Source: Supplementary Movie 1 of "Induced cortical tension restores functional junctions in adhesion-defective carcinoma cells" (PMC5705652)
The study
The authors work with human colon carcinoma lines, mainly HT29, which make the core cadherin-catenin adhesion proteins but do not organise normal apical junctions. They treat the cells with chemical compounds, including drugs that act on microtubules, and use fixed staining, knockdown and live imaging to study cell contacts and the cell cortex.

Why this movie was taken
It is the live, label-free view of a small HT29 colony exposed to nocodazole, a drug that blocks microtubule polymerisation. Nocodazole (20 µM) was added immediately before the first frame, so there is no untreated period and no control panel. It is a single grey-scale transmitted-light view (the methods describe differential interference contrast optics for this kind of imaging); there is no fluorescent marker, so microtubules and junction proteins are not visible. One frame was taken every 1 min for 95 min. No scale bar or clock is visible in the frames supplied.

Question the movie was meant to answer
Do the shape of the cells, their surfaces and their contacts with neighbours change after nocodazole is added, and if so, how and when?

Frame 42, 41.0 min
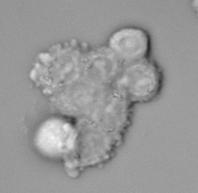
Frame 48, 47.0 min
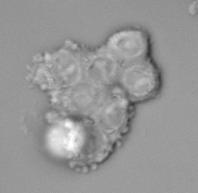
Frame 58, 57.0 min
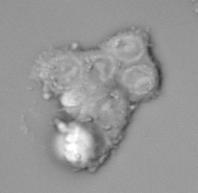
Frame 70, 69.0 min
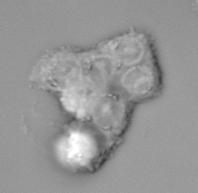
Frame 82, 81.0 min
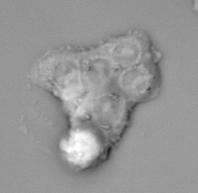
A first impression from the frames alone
Cell-in-cell-like arrangement: the lowest cell ends as a crescent around the round cell. Seen: the round cell begins beside the lowest cell, whose body and nuclear outline are visible at 41-42 min. From about 36 min it advances onto the lowest cell. From about 57 min only a blebbing rim of the lowest cell, with a dark crescent inside it, curves round one side of the round cell, and this persists to 94 min. Established: entosis needs cadherin contact and Rho/ROCK-driven actomyosin, and the outer cell typically becomes a crescent; mitotic rounding can also promote it. Inference: nocodazole may create a stiff round cell and a deformable neighbour, giving a partial or stalled invasion. The notes treat this mainly as climbing or failed integration. Simple overlap with a DIC shadow remains a strong alternative.

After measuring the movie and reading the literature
Round cell overlaps neighbour; cell-in-cell not shown
In one colony of colon cancer cells given nocodazole, a round cell moved across its neighbour, and the "crescent" left showing is better explained by the round cell overlapping a neighbour that stayed in place than by one cell entering another, although no depth image was taken.

No z-sections exist, so the test that would decide between overlap and cell-in-cell cannot be run. What follows rests on one event in one movie.

The round cell does move on to the lowest cell, by about 27-32 pixels (9-10 um) between frames 30 and 60. The question is whether the lowest cell turns into a crescent around it.

Most landmarks say no. A bright line at the lowest cell's left border stays at x 69-75 in 8 of 8 windows from frame 28 to 78 in two adjacent rows, although the round cell has passed across it. The search range was narrow, so continuity and contrast count for more than the exact positions. An inner arc, read as the right nuclear edge, holds until about frame 75. The right outer margin moves slightly inward. A granule of the lowest cell is seen at the same place within the disc; it beats at least 95% of control windows in 3 of 7 averaged windows from frame 45 on.

Other measurements weaken this. The bottom margin moves outward by 4-6 pixels, and I cannot separate the lowest cell from the round cell's halo there. The granule fails in the other four windows. The round cell's edge softens in frames 48-56, as if lifted, but one focus measure returns towards its start later, and the lowest cell's texture also declines. Depth order is therefore inferred.

The dark inner band is partly DIC shading, but not wholly. The round cell's darkest rim changes direction with time. In Supplementary Movie 2 one arrowed round cell keeps a dark right to lower-right side in 7 of 7 detections while it shifts over the sheet, yet only 36 of 74 detections of all bright cells share that sector. That cell rounded up inside the sheet, so it repeats the overlap, not the advance.

The paper prints the event in Fig. 1e without comment, and Supplementary Fig. 1c shows more round cells, called likely mitosis-arrested. Durgan et al. showed nocodazole-linked mitotic entosis in 16HBE by confocal imaging; in A431 nocodazole inhibits entosis.

I put overlap at about 0.7, a thin flap at 0.12, a partial cup at 0.1 and passage underneath at 0.08. That the round cell is mitotic, and that contraction pulls it, is untested. The cell-in-cell reading is not supported, and nothing new is shown.

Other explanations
1. Partial or stalled entosis (cup of the lowest cell around the round cell): about 0.1. For: contact and raised RhoA activity in nocodazole (paper); nocodazole raises cell-in-cell formation in 16HBE; bottom margin moves out. Against: inner arc and right margin not displaced; no vacuole outline seen; in A431 nocodazole inhibits entosis and outer-cell protrusion. Untested: z-sections.

2. Thin flap of the lowest cell over part of the round cell, without internalisation: about 0.12. For: a beaded bright border lies across the disc and shifts left after frame 60. Against: only the softening of the round cell's edge, which is weak late in the movie.

3. Round cell goes under the lowest cell: about 0.08. Against: same focus evidence, with the same limits.

Drift or splice: rejected.

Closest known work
Nearest: PMC5505699 (Durgan, eLife 2017; opened by search terms). Taxol, nocodazole and STLC raise adherent cell-in-cell formation in 16HBE over 24 h; MCF7 and HCT116 (colorectal) do it without drug. Same: nocodazole, a round cell meeting an adherent neighbour. Differs: internalisation shown by confocal; hours, 100 ng/ml. Left as new here: nothing shown; only an untested possibility of an early event in HT29.

PMC5624876 (opened by search terms): A431/MCF7 entosis pushes the outer nucleus into a crescent; nocodazole inhibits it. Here no pushed-aside nucleus was seen.

PMC7563411 (abstract only): crescent nucleus and vacuole as criteria.

PMC5705652 (source, opened): rounded HT29 cells in nocodazole.

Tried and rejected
Circle fitting jumped between two borders (cx 67 to 83 within 4 frames), so its centres and widths were dropped. Single-frame granule matching was near null in many frames; three-frame averages were mixed; longer averages pass in some windows only. The a check "gap" jumps between shadow and outer rim from frame 65 and was not used. A fixed DIC-shadow direction as the full cause of the crescent was tested and did not hold uniformly, so my earlier claim was narrowed. The claim that the outer margin nowhere moves outward was withdrawn.

